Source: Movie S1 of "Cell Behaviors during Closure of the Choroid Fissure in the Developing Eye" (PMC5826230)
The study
The authors use live confocal imaging of zebrafish embryos to follow cells around the choroid fissure, a transient opening along the ventral retina and optic stalk, during the period when it normally closes. They also ask whether surrounding periocular mesenchyme contributes to closure.

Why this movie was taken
It is part of the basic description of cell organisation at the fissure, a live companion to antibody staining of fixed eyes. The embryo is Tg(ctnna:citrine)ct3aGT, with no treatment described. The single grey channel is citrine-tagged α-catenin, which marks adherens junctions between cells. One panel; nothing but the scale bar is labelled. Each frame is a maximum projection of 10 confocal sections, 10 min apart. The movie caption gives 38 to 48 hours post-fertilisation (hpf); the figure legend for the same movie says 34 to 44 hpf, so the exact age is unsure. No clock is printed. Embryos were imaged at 28°C. Scale bar 20 µm.

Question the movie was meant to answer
Does the distribution of α-catenin-labelled junctions at the choroid fissure change over this period and, if so, where and when?

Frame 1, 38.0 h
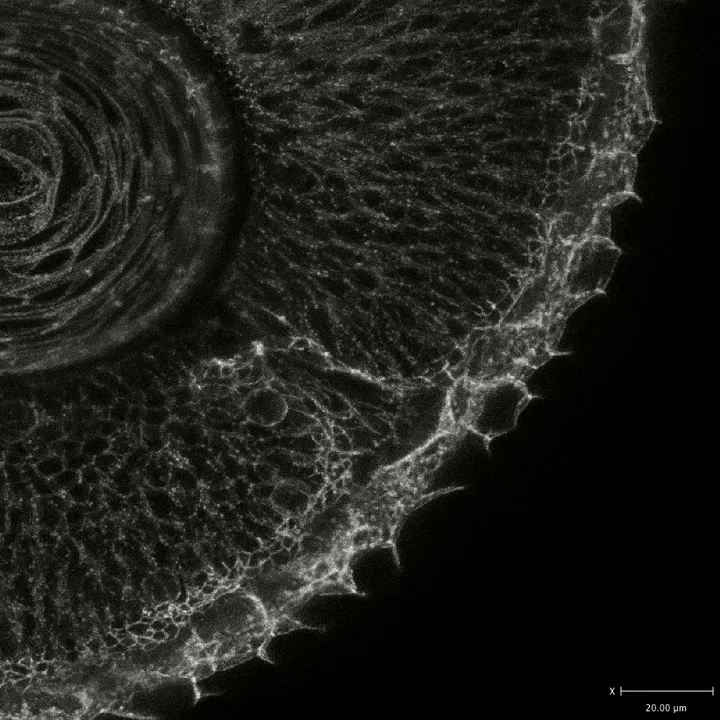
The choroid fissure is a temporary gap in the ventral optic cup, where two lobes of retina face each other between the lens and the outer edge of the eye. In vertebrate eyes generally, it admits periocular mesenchyme and hyaloid vessel cells; later the basement membrane lining it is removed and the margins join into continuous epithelium. Failure leaves a coloboma. α-Catenin links cadherin complexes to actin, so the citrine fusion shows where cells adhere and whether junctions are rearranged as the margins meet.

Here the lens lies beside the retina, its fibre cells wrapped in concentric shells. Retinal neuroepithelial cells extend radially, and their outward-facing apical ends form a bright junctional honeycomb beneath the tissue covering the eye, probably pigment epithelium, mesenchyme and surface epidermis. At the fissure this band turns inward toward the lens along both lobes, as a strong line on one and a looser mesh on the other. The lobes therefore still look separate, with distinct margins and no continuous apical band across the gap. Weakly labelled, elongated profiles lie between them, possibly mesenchymal or vascular cells, though this marker cannot identify them. Rounded cells near the margin and apical surface may be dividing. Whether the margins already touch deeper down is unresolved in this projection.

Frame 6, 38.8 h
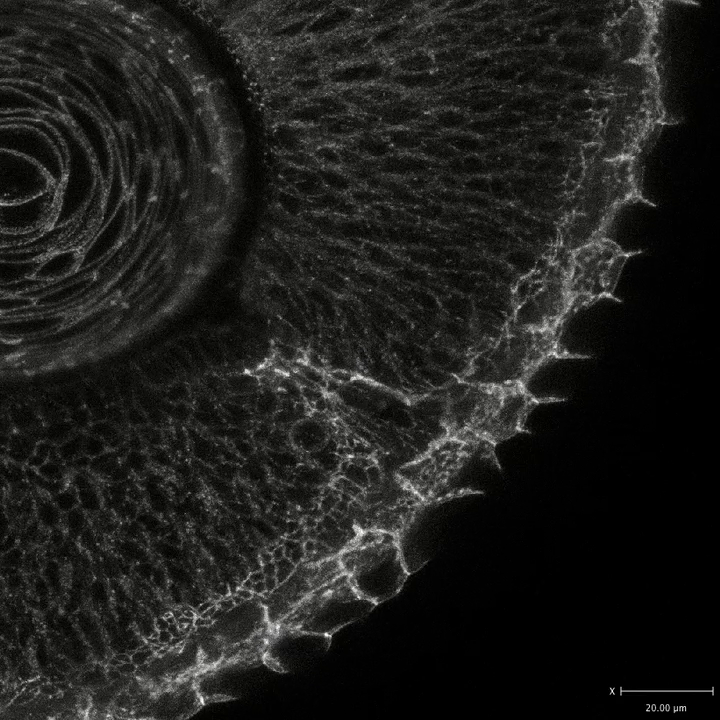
The apical junctions at the two lobes have begun to reorganise: their inner limit has drawn back from the lens, and the junctional network looks more compact there. Part of the movement is a shift of the whole eye, but the junctional front moves farther than the lens rim. The looser mesh now runs close to the strong line at their inner ends, while a gap persists between them farther out, still crossed by faint elongated profiles. The margins may be joining from the lens side outward, with α-catenin redistributing as cells exchange neighbours, but the changed view of the lens shells suggests some focal drift, so fusion is not established.

Beside the mesh, a rounded neuroepithelial cell is briefly paired with a second round profile around 38.3 h, then only one remains distinct. A second rounded cell nearer the outer surface disappears by 38.6 h. Mitotic rounding near the apical surface would fit, though no cleavage is resolved.

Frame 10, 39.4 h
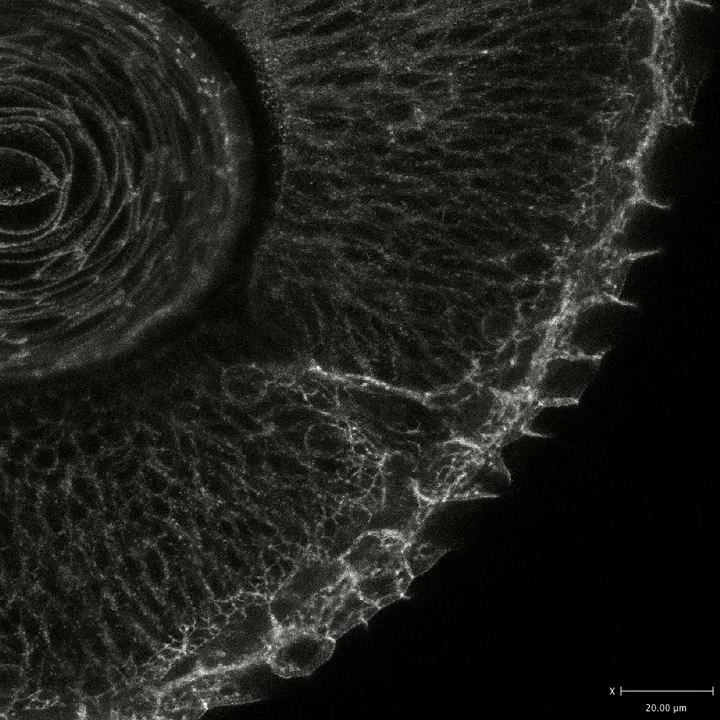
The junctional seam between the lobes is still losing its lens-side end. The bright α-catenin cluster there dims from 38.9 h and has lost about half its signal by 39.4 h, while the stretch farther out keeps most of its own, so the strong line now starts roughly 10 µm farther from the lens, beyond the slight drift of the eye. Because this stretch fades where it lies rather than sliding outward, local junction disassembly or redistribution, as facing cells integrate into one epithelium, is plausible. However, the honeycomb at the outer edge of the mesh-bearing lobe also blurs and the surface cells change in profile, so part of the loss may be tissue leaving the imaged depth.

Farther out, the lobes remain separate: the strong line persists along one margin, the mesh looks sparser on the other, and faint profiles still occupy the gap.

A neuroepithelial cell beside the mesh stays round throughout, and by 39.2 h others have rounded near the vanished cluster and near the opposite lobe's outer surface. Mitosis is likely for the newcomers, but the first cell has been round for about an hour, longer than the half hour of a normal retinal division imaged elsewhere (PMC3814721), and no division is visible.

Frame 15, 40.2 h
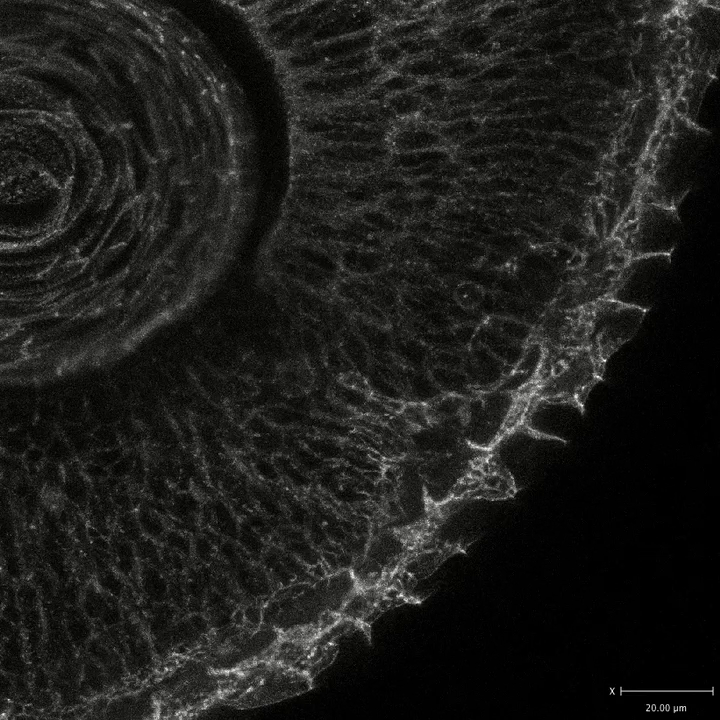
The fissure's apical junctions are losing their sharp line on the lens side. α-Catenin along the strongly labelled margin dims from 39.7 h, and by 40.2 h it has broken into a thin, beaded strand. Its inner end lies several micrometres farther from the lens, more than the eye has drifted. A bright node in the opposing mesh barely moves, so this is not simply the whole seam sliding outward.

Where the line has faded, retinal cells form a more continuous array, and the mesh has become oblique streaks that approach the remaining strand. That fits margin cells integrating and redistributing their junctions from the lens side outward; in other zebrafish work, margin cells leave the fold and their junctions become disorganised before realigning (PMC7829581). Nearer the surface, dark spaces still separate the lobes, and from 40.0 h rounded outlines hang from the strand into this gap. The lens core and surface cells also change profile, so a shift in depth could contribute and fusion remains unproven.

The rounded cells beside the mesh and the former cluster are no longer distinct by 39.9 h. Mitotic exit is possible, but the cell beside the mesh had been round for more than an hour, long for one division, and no daughters are resolved.

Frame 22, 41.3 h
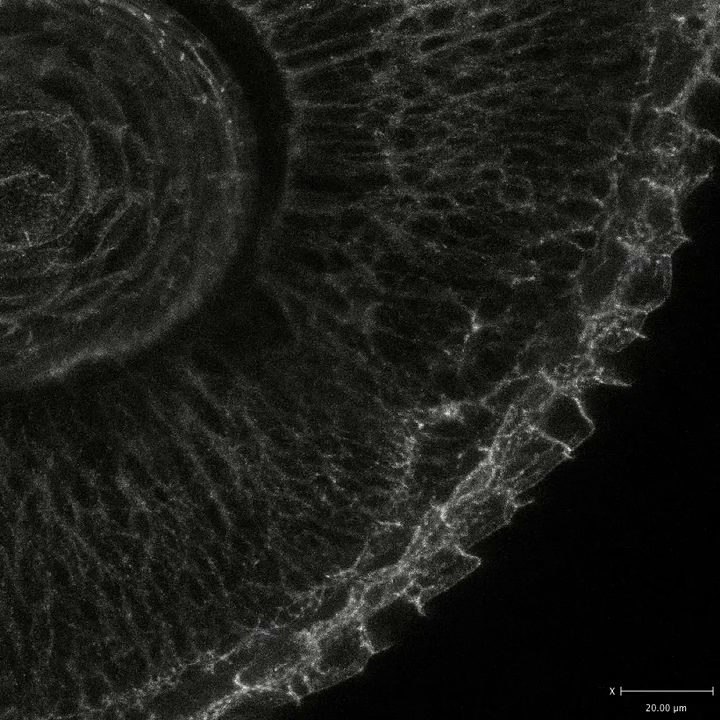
The lobes' apical junctions now converge on one shared apex, and that apex keeps withdrawing toward the eye's outer surface. It ends roughly 10-15 µm farther out than at 40.2 h, while the lens rim hardly moves and the eye's outer surface shifts only about 4 µm. The remaining strand of the strongly labelled margin shortens from its lens end, and the opposing mesh narrows into a beaded column meeting it at a corner. Retinal cells lensward of this corner form an array with no obvious apical seam. This supports margin cells joining and redistributing α-catenin from the lens side outward.

Rounded profiles under the strand persist until 41.1 h, then give way to a bright α-catenin cluster by 41.3 h. Local junction compaction as facing cells meet is possible, as is a cell rounding or leaving the plane. Another cell, about 8 µm across, is round at the strand's lens-side tip at 40.5-40.7 h, where a margin cell could be dividing. Farther out, a gap with faint profiles remains, so closure looks partial.

Within the lobe that bore the strong line, isolated α-catenin foci appear beneath the surface from about 40.3 h and brighten, perhaps the first sign of an apical junction band there. A new round cell, perhaps mitotic, appears in the same lobe by 41.0 h. The lens core blurs and surface cells show broader faces, so a depth shift probably contributes.

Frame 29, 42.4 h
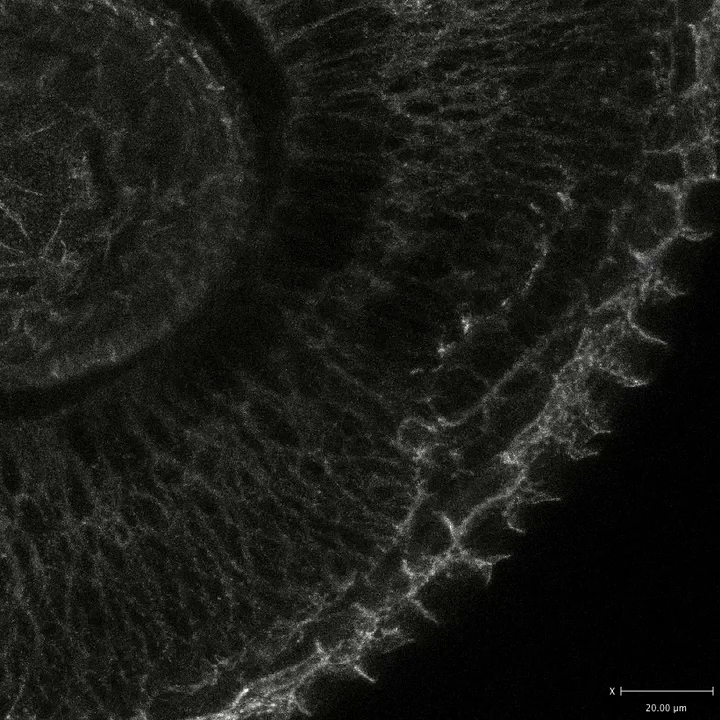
The lobes' shared apex has stopped withdrawing: it holds its position while its bright α-catenin cluster dims after 41.8 h. A rounded profile about 7 µm across, visible from 41.6 h, now occupies the corner, perhaps a margin cell or a cell entering mitosis. On either side, the margins are outlined by smoother, more continuous lines, with a gap and faint profiles still outside them, so closure remains incomplete at this level. In other zebrafish work, the first contact forms in the lens-facing third of the fissure and a hyaloid vein segment ends up below the joined margins (PMC7215994), so a vessel may be what fills this gap.

Within the lobe that bore the strong line, α-catenin builds from the earlier isolated foci into a beaded arc roughly 50 µm long, parallel to the eye's outer surface, and largely assembled by 42.2 h. It is probably an apical junction band where neural retina meets pigment epithelium or folds at the rim, but new assembly and a new depth are hard to separate. The lens shells give way to converging, suture-like lines and the surface cells turn edge-on, so depth clearly changed. Because most of that change comes as the apex stops, it casts more doubt on the arc than on the earlier withdrawal.

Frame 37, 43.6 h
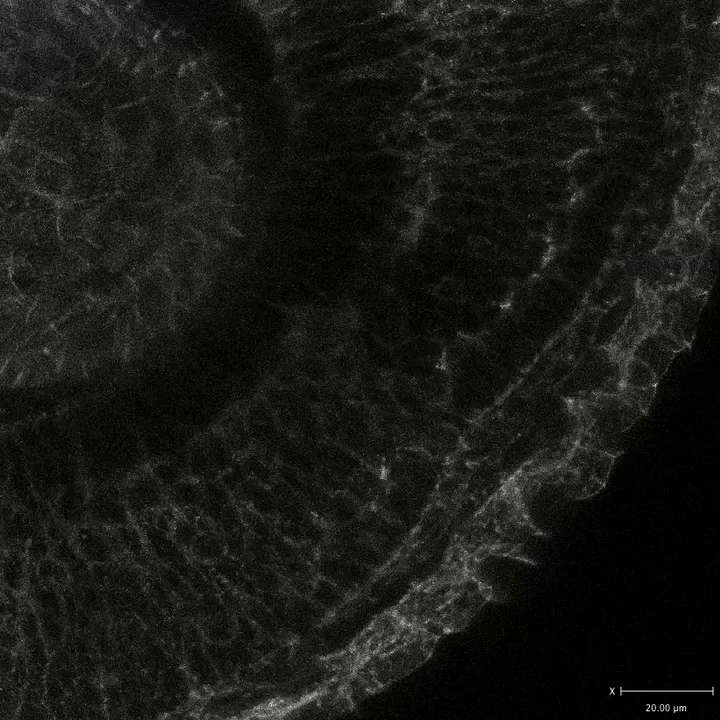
The two retinal lobes now share an almost continuous outer contour. The notch between them is flattening, mostly after 43.0 h: its corner moves out by several micrometres, and by 43.6 h the two margin lines run nearly straight into one another. Lensward of it, retinal cells form an unbroken, domed bundle spanning the fissure region, as expected if cells already join the lobes there. Thin elongated profiles now lie parallel to the outer contour in a narrower space beneath the surface cells. This fits margin alignment and closure at this level, but the lens loses its sharp rim and the surface cells again show broad faces, so a depth shift could produce much of it.

The beaded α-catenin arc persists and its end extends toward the fissure, while a separate bright focus appears in the opposite lobe by 43.5 h. They may belong to the apical bands of the two lobes, still unconnected.

The round cell at the corner shrinks to about 5 µm at 42.7 h and is indistinct at 42.8 h; a larger profile, 7-8 µm across, then holds the corner until 43.5 h. These are probably two successive cells, or one cell changing shape. The later one, round for about half an hour, could be mitotic, but no division is resolved.

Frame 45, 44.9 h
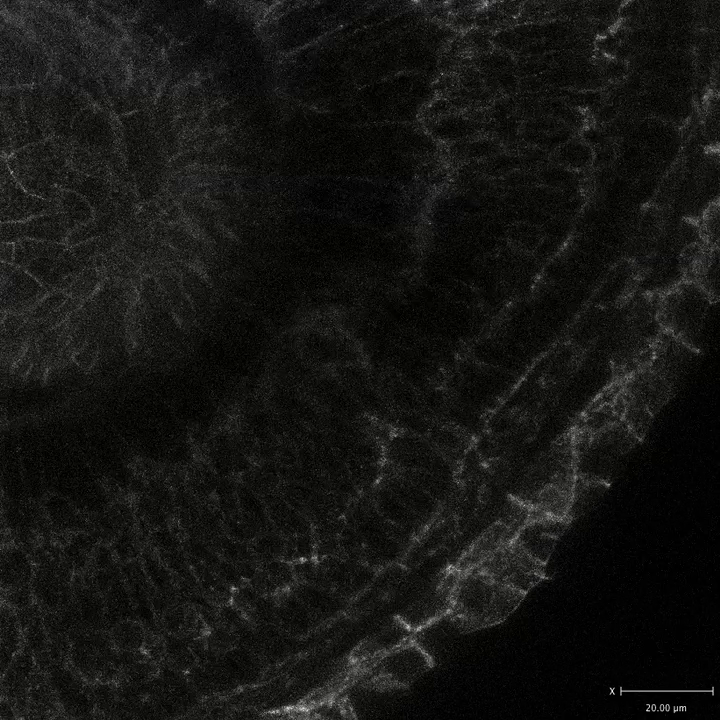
The second retinal lobe is now building a junctional band to match the first. Its isolated α-catenin focus divides into several puncta by 44.2 h, and by 44.7 h these form a short line beside the fissure, with a beaded row continuing away from it, roughly parallel to the outer contour. In the first lobe, the beads merge into a smoother arc but fade toward the fissure. The two bands point toward each other across a weakly labelled stretch of about 20-25 µm, so a continuous apical band has not formed here. The lens fibres again converge on a suture-like focus and surface cells turn edge-on, so new depth could reveal both bands.

The outer margin still kinks at the fissure, so the flattening I described did not continue and alignment remains incomplete.

In the first lobe, a compact α-catenin band about 30-35 µm lensward of the arc is well defined from the start of this interval. It borders a dark strip facing the lens, crossed by thin radial processes, that could be the ganglion cell layer. The band is possibly nascent inner plexiform layer; elsewhere, inhibitory neurons reach the forming plexiform layer from about 45-48 hours (PMC4529032).

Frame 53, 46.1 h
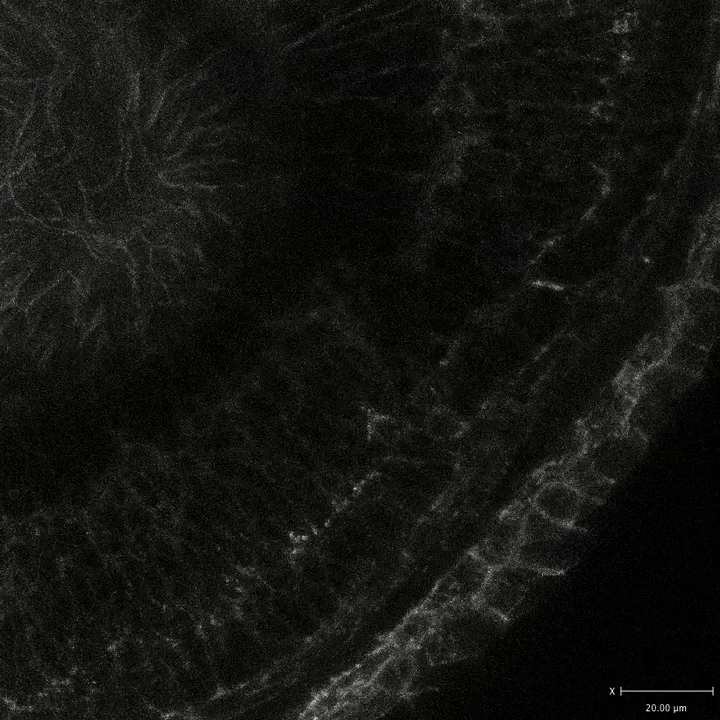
The two lobes' junctional bands are coming into alignment, though they remain unconnected. In the second lobe, the α-catenin line beside the fissure loses its bend between 45.3 and 45.7 h. Its beads now form a straighter row parallel to the eye surface, while the fissure end condenses into a small cluster on the lens side. The first lobe's beaded arc ends about 15-20 µm away, so a continuous apical band is still missing here. Lens sutures and surface cells also change profile, so part of this alignment may be a new depth.

A bright bar appears at the first lobe's arc at 45.8 h as a short focus and lengthens to about 6 µm by 46.1 h, pointing from the arc toward the outer contour. It could be a junction between two cells that is forming, tightening or newly exposed. A faint round cell nearby, visible through much of the interval, may be mitotic, but no division links it to the bar.

At the outer margin, the first lobe's line dims and breaks up, and a round profile reappears at the corner. This could be margin remodelling, but loss of focus is equally plausible.

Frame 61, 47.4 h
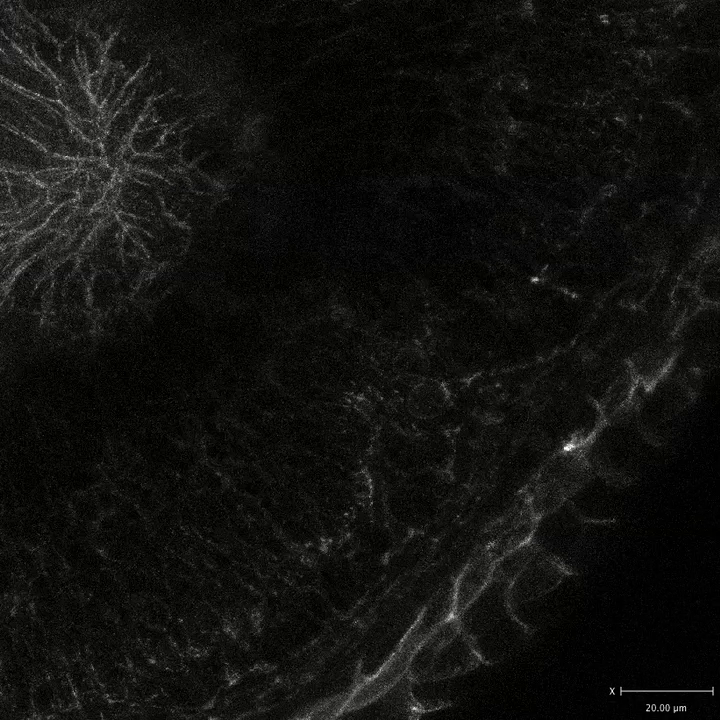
The two lobes briefly link through the cell at the fissure corner, then the link breaks up. From 46.3 to about 46.8 h a thin α-catenin line, roughly 8 µm long, runs from the second lobe's cluster to a round cell about 8 µm across. The same cell touches the first lobe's outer contour, so a nearly continuous chain crosses the fissure. It reaches that contour rather than the first lobe's arc, so it may be a margin cell sharing contacts with both sides rather than a joined apical band. By 47.1 h the line is reduced to scattered puncta.

The alignment I described at 46.1 h also did not hold. The second lobe's straight row bends between 46.3 and 46.6 h and becomes a beaded strand running lensward along the fissure, while the first lobe's arc fragments, mostly after 46.8 h, and its outer contour sharpens into a line curving inward. Margin cells could be remodelling their contacts, but the level sampled probably changed: the lens fibres resolve into a branching, suture-like star and surface cells turn edge-on together. The fissure may therefore be more closed at some depths than at others.

The first lobe's bright bar stretches to about 10 µm by 47.1 h and separates into two foci, as if the contact were being pulled out or split. The possible plexiform band fades, so its growth cannot be followed here.

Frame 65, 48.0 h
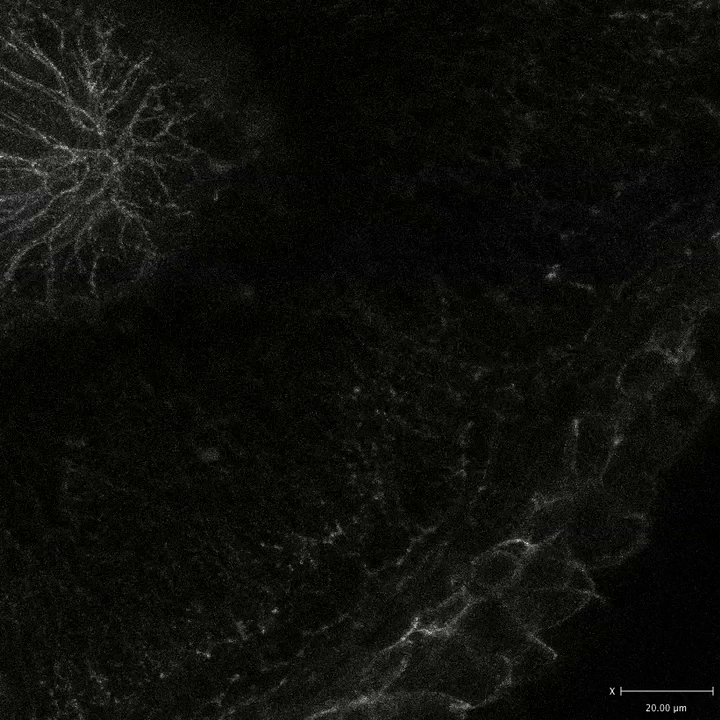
The fissure margins still lack a continuous α-catenin band at this level as the movie ends. The second lobe's lensward strand stays beaded until 47.8 h and then thins into scattered puncta, although its row parallel to the eye surface persists. The first lobe's inward-curving contour also fades, mostly by 48.0 h. Between them, a short beaded junction stays upright, and a faint outline, clearest at 47.8 h, links it to the strand's outer end around a dark pocket roughly 15 µm wide. Margin cells may be joining on that side, but a curved edge of one lobe would look similar.

The surface cells, probably epidermal, change from a tight edge-on seam to broad polygons, and their brightest node disappears. With the wider dimming, this points to changed depth or lost signal rather than general junction disassembly. Both ends of the first lobe's former bar survive, the lens-side focus more strongly, so it is a lasting junctional feature. Overall, α-catenin is clearly redistributed near the fissure, but completed fusion is not shown.

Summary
The choroid fissure closes when two retinal lobes meet and their edge cells exchange separate margins for shared contacts. α-Catenin, which couples cadherins to actin, shows where those contacts are. At 38.0 h the lobes carry separate junctional bands, a strong line and a looser mesh, reaching close to the lens. These bands fade from their lens end and converge on an apex that stops by about 41.6 h, 30-35 µm farther from the lens rim. Retinal cells form a continuous-looking array where the bands had been. This fits margin cells remodelling their adhesions from the lens side outward, until they reach a gap that may hold a vessel. From 42.4 h a beaded arc, probably an apical band, lies inside the first lobe, and the second lobe shows a similar row by 44.7 h. The two approach at 46.1 h but never join; from 46.3 to 46.8 h a thin junction links the second lobe, through a round corner cell, to the first lobe's outer contour. By 48.0 h only scattered junctions remain visible. Concentric lens shells give way to a suture star and the signal falls by more than half, so the later frames sample a different depth with weaker labelling.

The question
The movie answers partly. α-Catenin distribution does change at the fissure. The clearest change is loss of the margin lines from their lens end outward between 38.0 and 41.4 h: compare 38.0, 40.2 and 42.4 h. Stretches fade in place, and the front moves about 35 µm from the lens rim while the eye's outer surface moves about 13 µm, so drift or retinal thickening alone cannot explain it. A depth shift could still contribute, but most of the lens change comes as the front stops. The study's companion Pard3 movie shows the same outward withdrawal into an arch over a pocket, and other work places first contact in the lens-facing third of the fissure (PMC7215994). Inner-to-outer order is therefore well supported, though not proven here. The later arcs (42.4, 46.1 h) cannot be separated from changing depth, and no lasting band crosses the fissure by 48.0 h. The age uncertainty makes "when" approximate by about four hours.

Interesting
1. Round cells keep appearing where the lobes meet: at the strand's tip (40.5-40.7 h), and at the corner from 41.6 to 42.7 h, 43.0 to 43.5 h and again around 46 h. Division could help reshape the margins, but a normal retinal division takes about half an hour (PMC3814721) and some of these last longer; cell death is less likely, as dying cells were not found in the zebrafish fissure (PMC7829581). Confidence is low. Histone-RFP, a lineage label and faster full-depth stacks would distinguish these.

2. A bright bar appears at the first lobe's arc at 45.8 h, stretches from about 5 to 10 µm by 47.1 h, splits into two foci and survives to 48.0 h while its surroundings dim. It may be a contact being pulled out under tension; I am confident it lengthens and persists, not about its cause. Myosin imaging and laser cutting would test tension.

3. An α-catenin band about 30-35 µm lensward of the arc condenses between 42.7 and 43.9 h beside a dark, ganglion-layer-like strip. It may be nascent inner plexiform layer, so differentiation may overlap with closure. Confidence is low to moderate. A *ptf1a* amacrine reporter with synaptic labelling would test it.

